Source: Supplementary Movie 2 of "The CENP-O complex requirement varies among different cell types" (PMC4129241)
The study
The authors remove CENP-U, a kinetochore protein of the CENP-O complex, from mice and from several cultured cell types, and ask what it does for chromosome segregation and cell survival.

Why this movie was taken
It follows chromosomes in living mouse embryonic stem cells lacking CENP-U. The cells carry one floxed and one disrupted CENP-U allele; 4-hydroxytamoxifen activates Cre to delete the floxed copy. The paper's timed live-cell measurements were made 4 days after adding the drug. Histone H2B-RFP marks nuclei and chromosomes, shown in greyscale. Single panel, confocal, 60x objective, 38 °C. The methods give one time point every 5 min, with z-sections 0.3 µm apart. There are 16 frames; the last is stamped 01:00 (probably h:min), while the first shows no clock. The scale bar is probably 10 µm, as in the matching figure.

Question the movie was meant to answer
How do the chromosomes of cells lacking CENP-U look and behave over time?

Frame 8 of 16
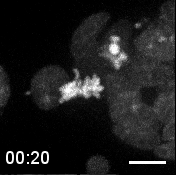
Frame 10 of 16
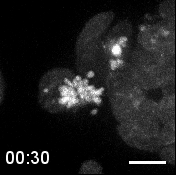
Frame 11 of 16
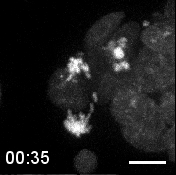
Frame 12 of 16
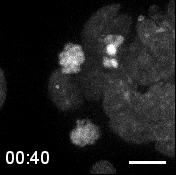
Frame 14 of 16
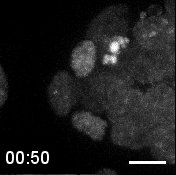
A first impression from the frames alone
Two off-plate bodies sit mirror-like on opposite faces of the plate, and anaphase follows within five minutes with laggards on the same flank. Seen: at 00:30 two similar compact bodies lie about 5 µm either side of the plate midline, if the bar is 10 µm, both on the colony-facing part of the plate. By 00:35 the sets have separated and two rods lie in line on that flank, one isolated and one almost joined to a set. By 00:40 neither is visible. Inference: (a) two late chromosomes joined just before anaphase; (b) they had not bi-oriented, and the checkpoint was satisfied or too weak to wait; (c) the bodies are the sisters of one chromosome that separated early, which the mirrored placement allows but does not show. The bodies lie off the spindle's central axis, so simple trapping at the poles fits less well than it first appears. The complex's role in robust attachment and Plk1 recruitment in other cells makes (b) plausible, but normal cells also have late aligners.

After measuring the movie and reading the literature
Two stray chromosomes just before the cell divides
In one stem cell treated to remove the kinetochore protein CENP-U, a stray piece of chromatin sits on each side of the central plate in the frame before its chromosomes are pulled apart, and two pieces then lag on the same flank; the authors already point arrows at all four.

What cannot be tested comes first: the movie has no centromere, spindle or checkpoint label and no control, and frames are five minutes apart. It can show where chromatin is, not why.

A dividing cell normally waits until every chromosome reaches the central plate. In this cell, treated to delete CENP-U, two bodies lie off the plate at 00:30, 4.8 and 5.3 µm either side of its midline and on the colony-facing half. By 00:35 the sets are 15 µm apart; one rod lies at the equator and another nearly touches the lower set, both on that flank. At 00:40 no separate piece is found, and the same test recovers a pasted copy of the isolated rod at 108 of 108 places. The observation is confirmed, except that the bodies are not equal: one is 1.6-1.8 times brighter.

The simplest reading is two late or misaligned chromosomes followed by lagging. Two rods were already off the plate at 00:10. Off-plate chromatin and a later laggard occur in 3 of 3 cells, all picked by the authors as examples; the mirrored pair occurs in 1 of 3, with the opposite face hidden in one of the others. The brighter body matches off-plate rods in all three cells.

Several results go against this. The dimmer body matches a laggard, as a single chromatid might. Chance symmetry ranges from 11% down to 1.4% as the window is tightened. Floating debris in another movie is as bright as a chromosome. So split sisters remain possible, though unequal brightness, early strays and ordinary timing (about 30-35 min; control 27.8 ± 7.3) weigh against them. Whether the bodies became the laggards, and whether CENP-U loss caused either, is untested in this cell.

The source paper already marks all four pieces with arrows in Fig. 4A(b). It counts lagging anaphases, about 8% without drug and over 40% with it, shows that ES cells arrest less well in nocodazole, and proposes a weak checkpoint while allowing other explanations. It does not, in the text I read, discuss the mirror arrangement.

Related work exists. CENP-U depletion in HeLa weakens cohesion, with single centromere dots on misaligned chromosomes after hours of arrest. CENP-Q depletion leaves chromosomes near the poles. Late aligners lag more often in other cells.

I conclude that the event is real, is already in the source figure, and is most simply explained as the authors explain it. Only the meaning of one mirrored pair is left open; counting centromere dots would decide.

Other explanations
1) Sisters of one chromosome separated before anaphase: about 13%. For: placement matches within 0.5 µm axially and 0.8 µm laterally; the lower body is laggard-like; CENP-U depletion weakens cohesion in HeLa. Against: the upper body is 1.6-1.8 times brighter and chromosome-like; rods were off the plate from 00:10; about 30-35 min is ordinary timing, while the HeLa separation was shown after hours of arrest; sisters already apart should not then lag. Unequal brightness is weak evidence because depth is limited.
2) Anaphase already starting at 00:30, bodies leading: about 8%. For: sets are 15 µm apart 5 min later. Against: the bodies are isolated.
3) Debris for one or both bodies: about 9%. For: an apoptotic cluster nearby, drifting spots, and ESM3 debris as bright as a chromosome. Against: off-plate rods in this cell before and after.
4) Normal late aligners unrelated to CENP-U: overlaps the best explanation and is not excluded for this cell; its timing is within the control spread (27.8 ± 7.3 min).

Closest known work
Nearest: PMC4129241 (opened; source): same cell and frames, all four pieces marked. Left over: mirror placement and the split-sister question, which this movie cannot answer.
PMC11182772 (opened, passages): CENP-U depletion in HeLa weakens centromeric cohesion; misaligned chromosomes with single CENP-C foci after 6 h MG132. Closest to the sister reading; differs in cell type and drug-prolonged metaphase.
PMC4282051 (opened, passages): CENP-Q depletion in HeLa leaves polar chromosomes; of cells reaching anaphase within 114 min, 19% had not congressed all chromosomes. Same complex; differs in subunit, cell type and long delay.
PMC6359495 (opened, passages): Kid or KIF4A depletion delays alignment and raises lagging; tracked late aligners lag more often. Same link, other perturbation.
PMC3149067 (search abstract only): cohesion loss on extended metaphase.

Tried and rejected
Brightness as proof of whole chromosome against chromatid: rejected. Off-plate bodies exceed laggards in ESM1 (4,447 against 2,810) and ESM3 (4,756 against 2,114), but the lower body here is laggard-like, earlier rods vary two-fold, and ESM3 debris reaches 4,288. Mirror symmetry as proof of sisterhood: rejected, since the chance value runs from 1.4% to 11% depending on windows chosen after the event. Mirror pair in other movies: not found, but ESM1 is occluded and the faint ESM3 object below the plate (1,797 and 2,282 units at frames 13 and 14) is uncertain. Tracking the bodies into the laggards: not possible at 5 min. A recalled chicken CENP-50 paper on premature sister separation was not returned by search and is not used.

